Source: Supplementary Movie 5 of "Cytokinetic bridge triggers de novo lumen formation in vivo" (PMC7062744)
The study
The authors image living zebrafish embryos to ask how cell division relates to the building of Kupffer's vesicle (KV), the fish left-right organizer. KV precursor cells gather into a rosette (the apical clustering stage) before the organ becomes a ball of epithelial cells around a fluid-filled lumen.

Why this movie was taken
It follows one mitotic cell within a KV during apical clustering. Magenta is Sox17:GFP-CAAX, a transgenic marker of KV cell membranes. Cyan is mKate-MKLP1, a tagged mitotic kinesin-like protein used as a live marker of dividing cells and of the midbody, the protein-rich structure in the thin bridge that links two daughter cells after division. Cyan is seen in only one region; the methods describe masking the signal to isolate single cells, so this was probably done here. No drug or laser treatment is described. Single merged panel, 3D rendering; the printed clock runs from 0 to 94 min in 48 frames, about 2 min apart. No scale bar in the frames shown.

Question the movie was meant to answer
When a cell divides in the forming KV, where do its daughters and any connection between them lie relative to the rest of the organ over time?

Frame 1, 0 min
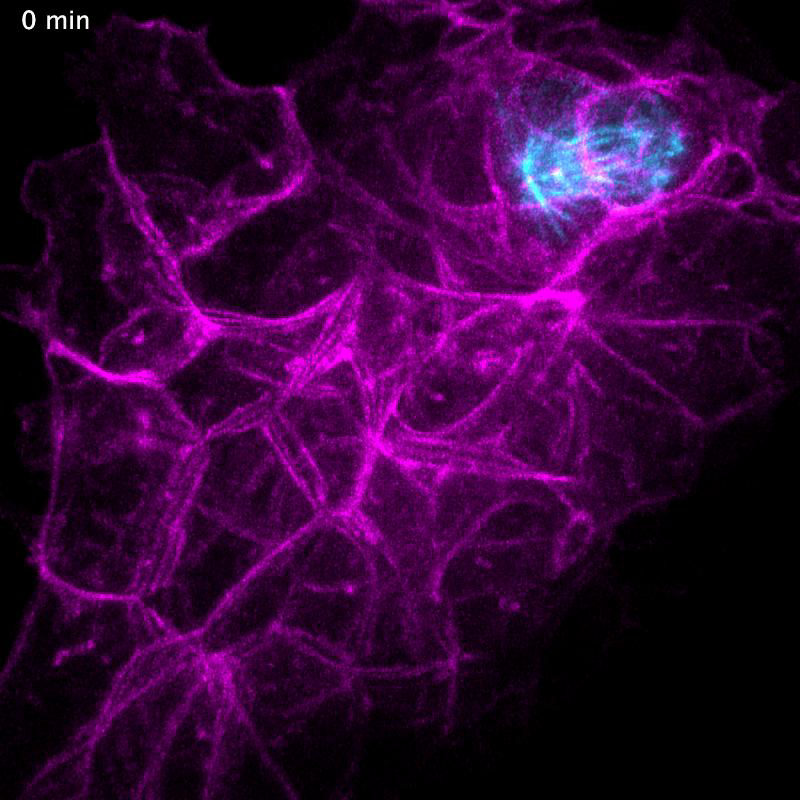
Kupffer's vesicle is built by a small group of Sox17-positive precursor cells that pull their apical membranes together into rosettes, then open a fluid-filled lumen where those apical surfaces meet. From other work, cilia in that lumen drive the flow that sets left-right asymmetry. Some precursors divide while this is under way, so a rounding, splitting cell must keep or regain its place among neighbours. MKLP1 is a kinesin-6 that, with its partner MgcRacGAP, bundles antiparallel microtubules at the spindle midzone, helps position the furrow, and persists in the midbody of the cytokinetic bridge. Following it shows where one division leaves its daughters and their connection relative to the apical centre.

The precursors are clustered but not yet a single epithelial ball: Sox17:GFP-CAAX membranes converge on several separate bright foci, which look like small rosettes, and no open lumen is evident. The labelled cell lies at the cluster's edge, beside one such focus. Its MKLP1 is spread along fibres across two adjoining lobes, suggesting microtubule binding in a mitotic cell, with no compact midbody yet. A membrane arc crosses between the lobes; it could be an early furrow or a neighbour's membrane overlapping in the projection, so the exact mitotic stage is uncertain.

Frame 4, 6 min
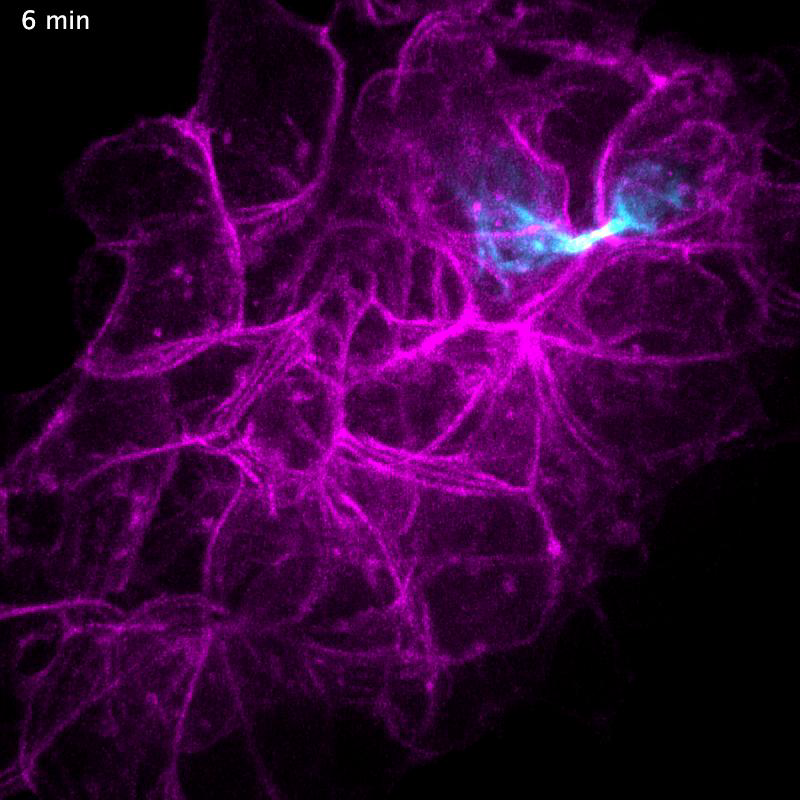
The labelled cell has gone through cytokinesis in about six minutes, and a narrow bridge now joins its daughters. MKLP1 left the diffuse fibres and concentrated at the midzone by 2 min, then drew out into a thin, bent strand as the furrow closed, with fainter fans of fibres still reaching into each daughter. This is what kinesin-6 bundling of midzone microtubules should produce, and it suggests the arc seen earlier was indeed the young furrow.

The closure looks lopsided. The daughters' membranes part in a deep cleft on the side away from the neighbouring rosette, leaving the bridge on the rosette-facing side, where a membrane strand runs from it to the focus. In other epithelia, furrows often ingress from basal to apical, placing the midbody apically; something similar probably happens here. The bridge sits slightly nearer the focus, though projection limits that measurement. A compact midbody is not yet distinct.

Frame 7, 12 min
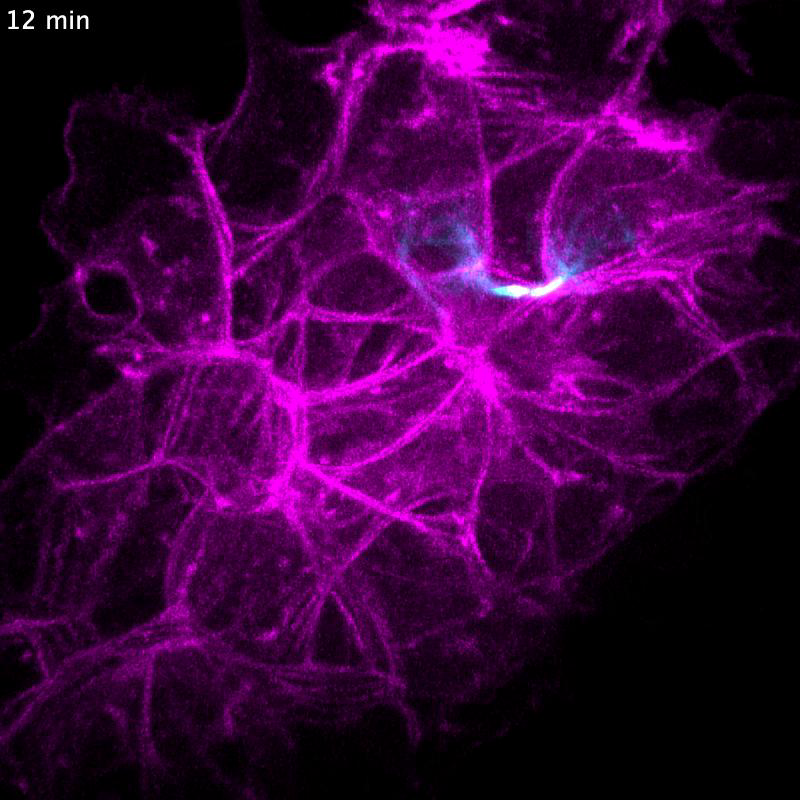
The daughters are now moving from cytokinesis into a bridge stage: the spindle midzone is being compacted into a slender intercellular bridge while the remaining spindle fibres are dismantled. MKLP1 fades stepwise from the fans in both daughters and stays strongest in the bridge, which thins and bows toward the neighbouring rosette. By 12 min its signal is pinched between two bright segments, possibly the start of midbody organisation, though no single compact midbody stands out. In one daughter, faint MKLP1 rings a dark round space, perhaps microtubules around the reforming nucleus.

The bridge stays on the rosette-facing side of the deep cleft and ends slightly closer to the bright focus, supporting the earlier idea of lopsided closure, although tissue drift and projection limit that measurement. The daughter with the ring also tapers along a membrane strand reaching the focus, so it probably keeps an apical contact there. Abscission is not evident, and no lumen has opened.

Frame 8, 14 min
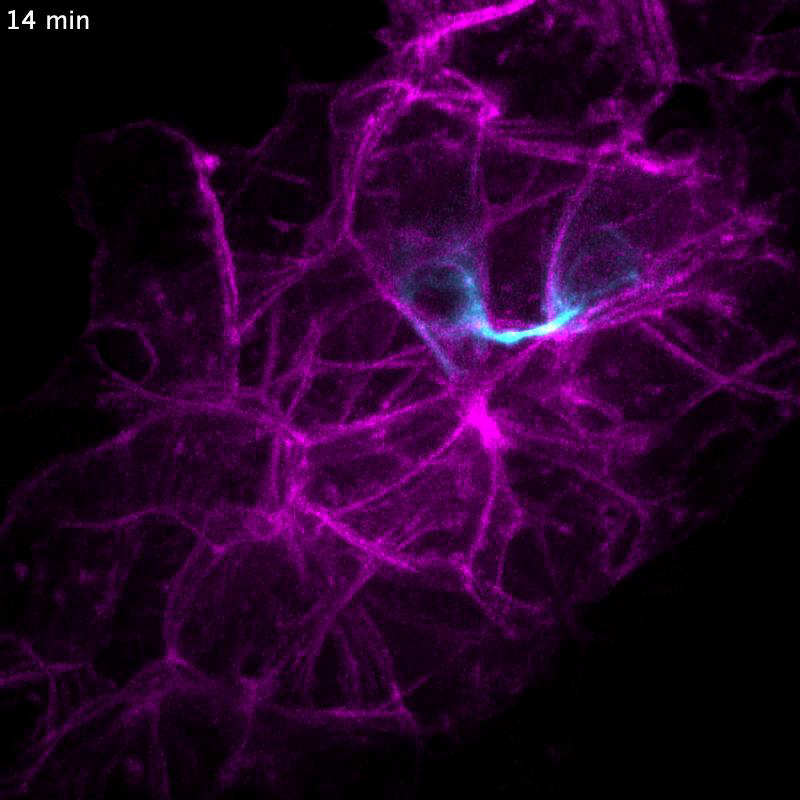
The daughters remain joined, and their bridge is still maturing rather than separating. MKLP1 now runs as one continuous, slender strand from daughter to daughter. The gap between two bright segments seen at 12 min has not lasted, so it was not a reliable sign of midbody organisation. The antiparallel microtubule bundle is probably still spread along the bridge, before kinesin-6 condenses into a compact midbody.

The daughter nearer the focus shows a clearer MKLP1 rim around its dark round space, and faint MKLP1 follows its tapering side almost to the rosette focus. This strengthens the idea that it keeps a foothold at the presumed apical centre, perhaps with microtubules running along that process. The other daughter retains only a weak fan of fibres.

The bridge and the focus shifted together by about the same amount, so this is drift of the whole cluster; the bridge has come no closer to the rosette over these two minutes.

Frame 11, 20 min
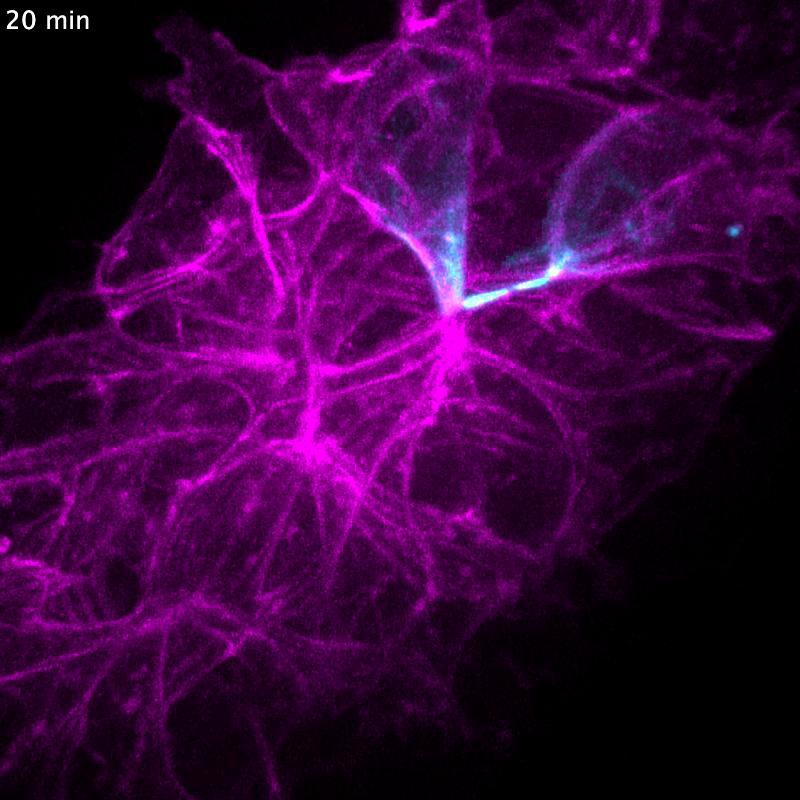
The daughter nearer the rosette is being drawn to its centre and is taking one end of the cytokinetic bridge with it. The gap between that bridge end and the focus shrinks step by step, to less than half its 14 min width, so this exceeds shared drift. The far end, at the sister, stays about as far from the focus as before. The bridge therefore pivots toward the presumed apical centre, straightening from a bow into a taut line.

The near daughter has become a wedge whose narrow tip reaches the focus, with MKLP1 concentrated in its neck. Probably its retained apical contact is constricting or being pulled in, as in other rosette-forming epithelia, and the adjoining bridge is towed along. A rotating cluster could shorten the projected gap, but the wedge argues for real remodelling.

The sister, still rounded, is tethered to the rosette side by the bridge. MKLP1 shows a faint mid-bridge gap, like the transient one at 12 min, so neither a mature midbody nor abscission is established.

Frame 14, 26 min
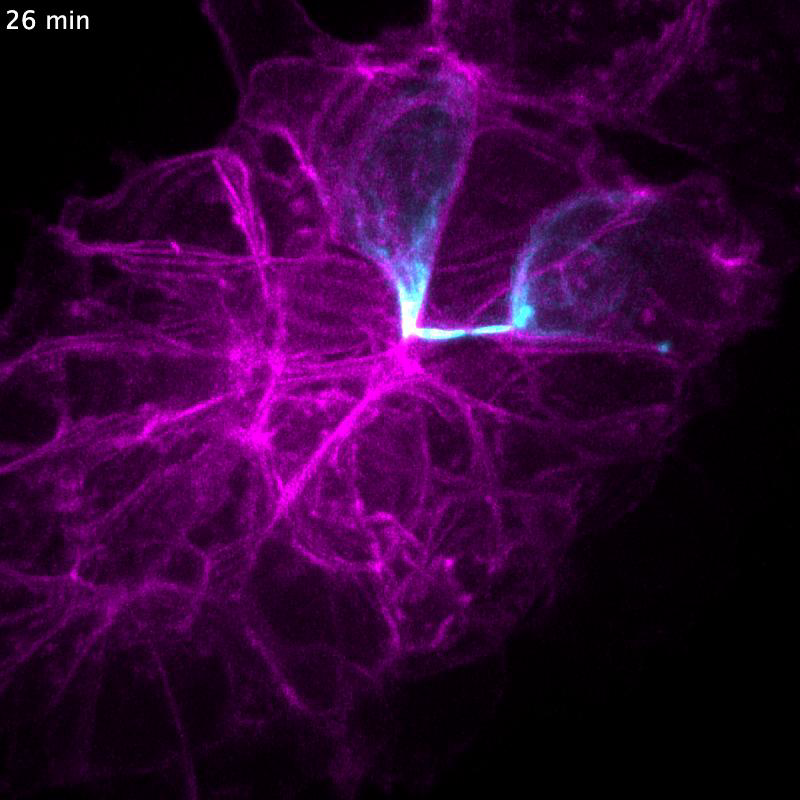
The near daughter is now anchored beside the rosette focus, and the bridge swings about that anchor rather than being pulled in further. The bridge keeps about the same length, and its sister end stays at nearly the same distance from the focus, while the sister rotates around it within the drifting cluster. The sister has therefore gained little on the centre, although the bridge still tethers it there.

The near daughter keeps a narrow tip at the focus, with MKLP1 bright in its neck, possibly on microtubules bundled toward the apical side. In the sister, MKLP1 gathers into a small knot at the bridge base.

The MKLP1 gap along the bridge recurs through the whole interval, shifting somewhat in position, so it probably reflects real reorganisation of the bridge. A maturing midbody should be rich in this tagged kinesin, so the gap is more likely a constriction or a local loss of microtubules than the midbody itself, and it does not prove abscission.

A straighter membrane band now runs from this focus toward a neighbouring one, perhaps early joining of rosettes. No lumen is evident.

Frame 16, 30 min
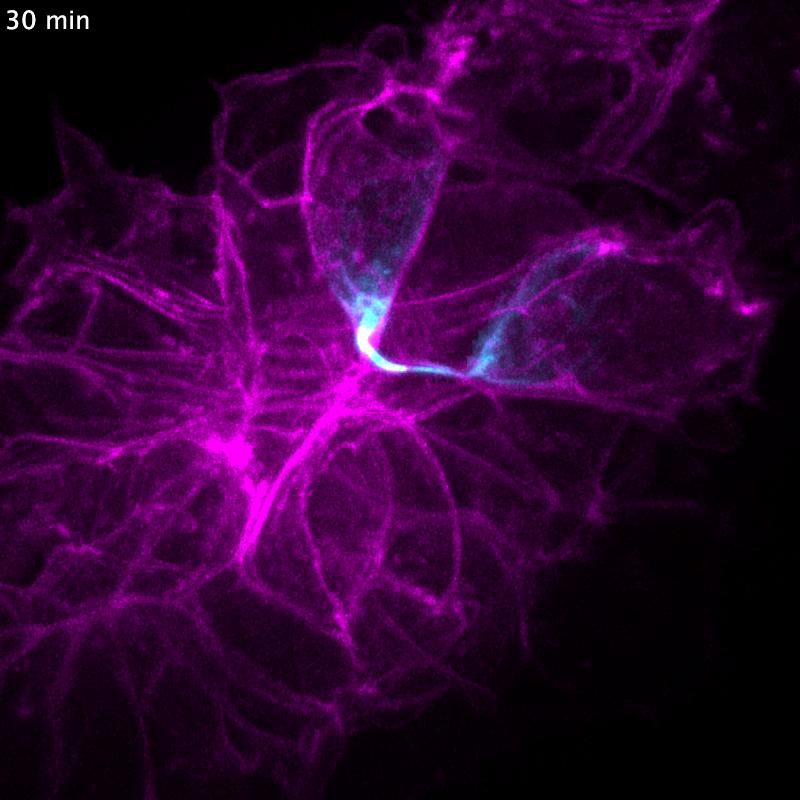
The sister is now beginning to polarise toward the rosette, tapering to a point where the bridge joins it, as the near daughter did earlier. Its rounded flank straightens into a wedge, but its tip has come no closer to the focus. This is reshaping without approach so far, perhaps spreading after mitosis with the bridge as its attachment.

MKLP1 is becoming lopsided along the bridge. By 30 min the half next to the near daughter is thick and bright, curving smoothly into its neck, while the sister's half is thinner and dims most at her end, a loss that starts by 28 min. The mid-bridge gap persists between the two halves, so it is a lasting feature of this bridge rather than a flicker. The strand is still continuous, so abscission is not evident. The faint MKLP1 in both cell bodies and the sister's knot weaken together in a single frame; a display or masking change could do this, so loss from the cells is not shown.

The membrane band leading from the focus thickens, and a second focus now lies close beside it, strengthening the idea that rosettes are joining into a shared apical seam. No lumen has opened.

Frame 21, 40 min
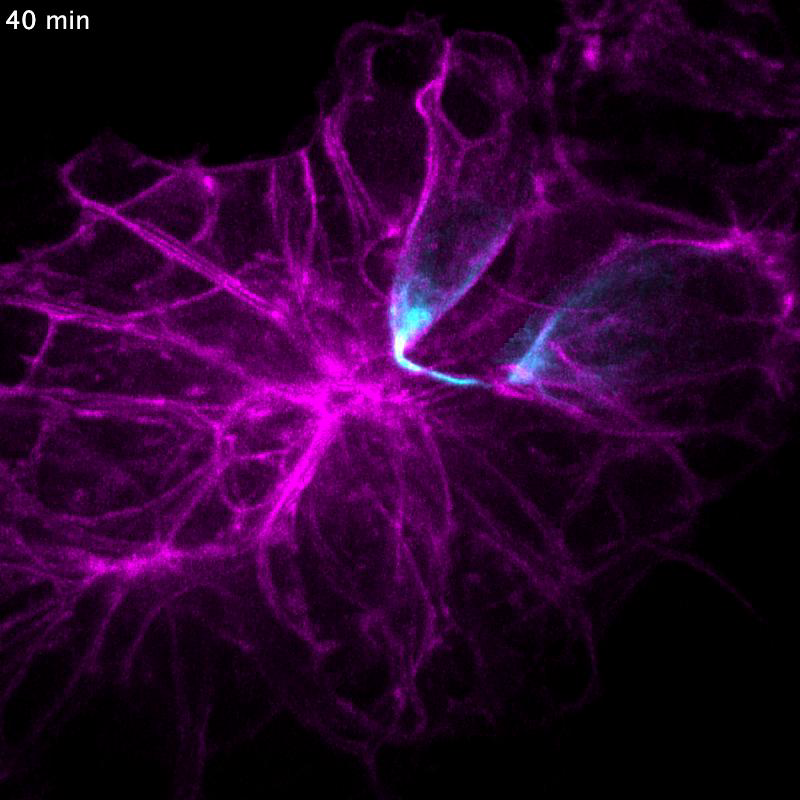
The precursors are consolidating their small rosettes into one larger apical centre. The second focus fades as a separate spot and the membrane seam gathers into a broad hub, with precursor membranes converging on it from most sides. Shared apical contacts are probably coalescing, as the joining band suggested, but no lumen is evident.

The near daughter has narrowed into a sharper wedge, with MKLP1 condensed in its neck and its tip at the hub's rim. The bridge lies beside the hub at about the same length, and the sister's tip has not come closer.

MKLP1 is withdrawing from the bridge's sister end: the dimming there deepens into a gap from 34 min and is almost complete by 38-40 min, leaving a rod attached to the near daughter. One-sided microtubule loss before abscission could explain it. Masking is an unlikely cause, because the paper's Movie 6, which appears to show the same division from another view, has a gap at the same place. Membrane signal still lies in the gap, so severing is unproven.

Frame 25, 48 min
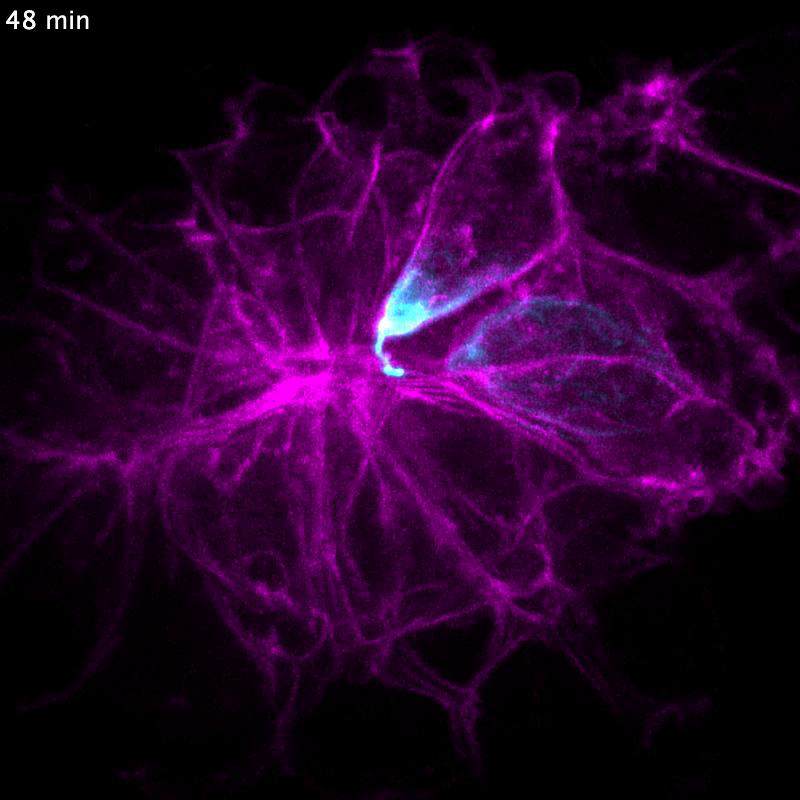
The bridge is collapsing toward the near daughter, probably as tension along it is lost. Its MKLP1 rod shortens by about half, kinks by 46 min, and by 48 min is a short hooked stalk ending in a bright knob. The knob is the best midbody candidate so far, lying close to the apical hub, though one frame cannot show that it is stable. MKLP1 also brightens in the near daughter's apical neck, while its tip stays at the hub's rim.

The sister is finally gaining on the centre: its tip moves closer to both the hub and the near daughter, mostly in the last two minutes, as MKLP1 fades from that tip. Severing on the sister side would explain the recoil, but her approach could also slacken an intact bridge. Membrane strands still run between them, so abscission remains unproven.

Precursor membranes now radiate from the hub nearly all around, although the seam still leads away to a second, smaller convergence, so the rosettes are not yet one. Small dark gaps within the hub do not persist, so they are not evidence of a lumen.

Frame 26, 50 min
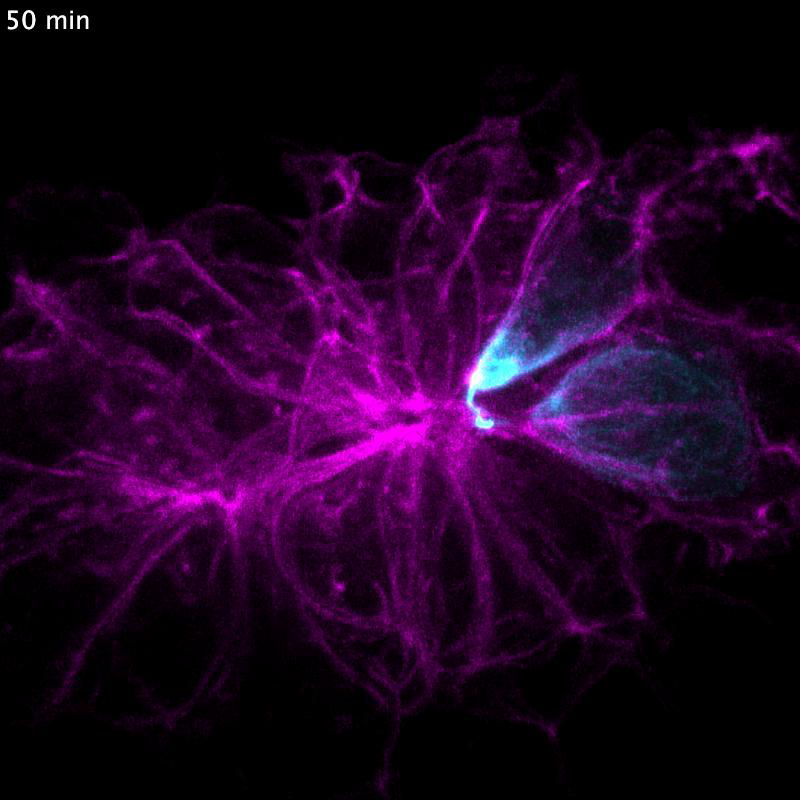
The collapsed bridge is holding its position. The whole cluster has drifted, but the MKLP1 stalk keeps its length and hook, and its bright end knob moves with the near daughter's neck and the apical hub, with no clear gain on either. Lasting through a second frame strengthens the knob as a midbody candidate, probably a compacted bridge remnant held beside the apical centre. The sister's tip sits no more than slightly closer to the knob, so her recent approach has slowed.

Faint MKLP1 now outlines more of both daughters, showing the sister as a teardrop pointed toward the knob. The outlined area more than doubles in one frame as background membrane signal drops, and another view of the same division (the paper's Movie 6) shows both bodies already filled, so this is a change in what is displayed rather than protein released from the bridge. MKLP1 dims to almost nothing before her tip, and abscission remains unproven.

A second focus with its own converging membranes persists at the far end of the seam, no nearer the hub. A narrow dark slit lies between two bright hub bands, too small to call a lumen.

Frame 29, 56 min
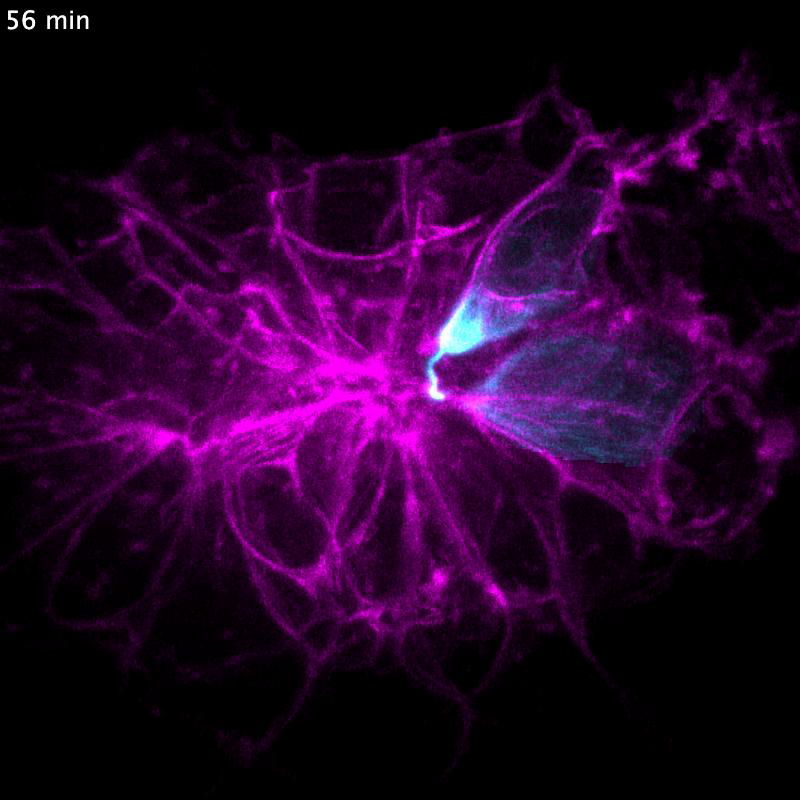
The sister is moving in again: the tip of her wedge now sits almost against the bridge remnant. She closes most of that gap by 54 min and then holds, while the remnant and near daughter largely keep their places beside the hub. The two daughters are therefore converging on neighbouring apical positions with the remnant between them. Faint MKLP1 streaks now fan from her tip, perhaps microtubules focused toward the apical side. Membrane still links her tip to the knob, so she may be following a surviving connection or building her own apical contact; abscission remains unproven.

The knob has lasted since 48 min, and its stalk has straightened into a slender kinked thread distinct from the near daughter's neck, strengthening the case for a midbody remnant at the organ's apical side.

In the hub, a changing slit or row of gaps recurs between two bright bands, perhaps apposed apical surfaces, but it is not widening into a lumen. The second focus remains separate.

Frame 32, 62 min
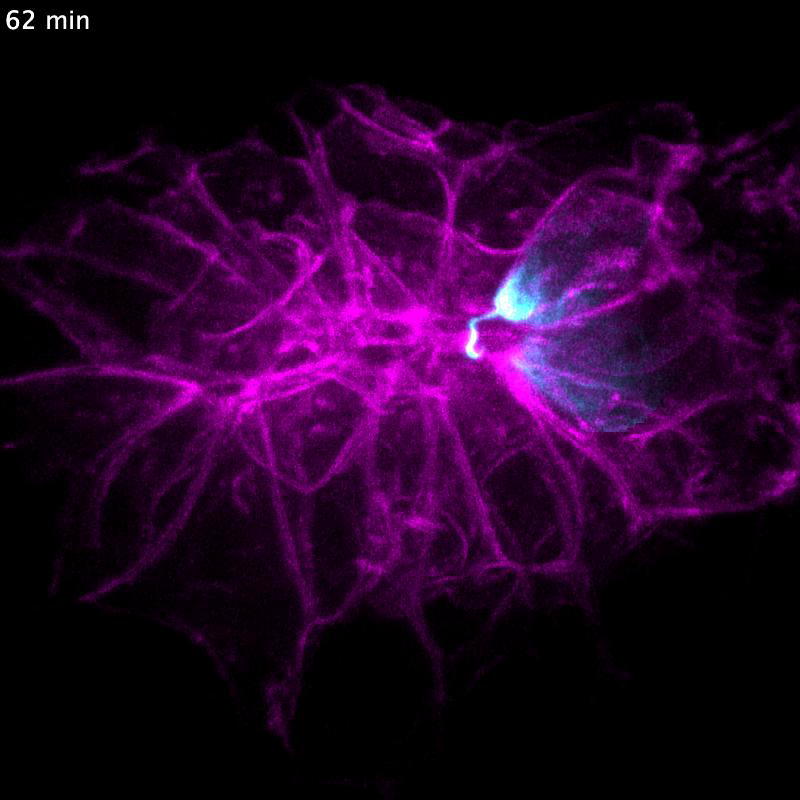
The two daughters are settling into neighbouring places in the rosette, with the bridge remnant held between their tips and the hub. The dark cleft between them narrows, mostly after 58 min, as the near daughter broadens and its MKLP1 condenses at the neck. Their flanks may not be meeting directly: by 62 min Sox17-positive membranes bound a darker wedge between them, and in another view of the same division (the paper's Movie 6) an MKLP1-negative cell profile lies there. A neighbour is therefore probably inserted between them, although overlap in the projection makes them look joined. Sox17-positive membrane thickens at the sister's tip and flank, with MKLP1 streaks still converging there, so she is probably building an apical end of her own.

The remnant keeps its distance from hub and sister. Its brightest part is now a short rod hanging from a thin thread rather than just a terminal knob, so the midbody candidate is better described as that whole segment. Abscission remains unproven.

The hub loosens into two roughly parallel membrane bands, and the gaps between them are longer and clearer by 62 min. Apical surfaces may be starting to part, but crossing strands argue against an open lumen.

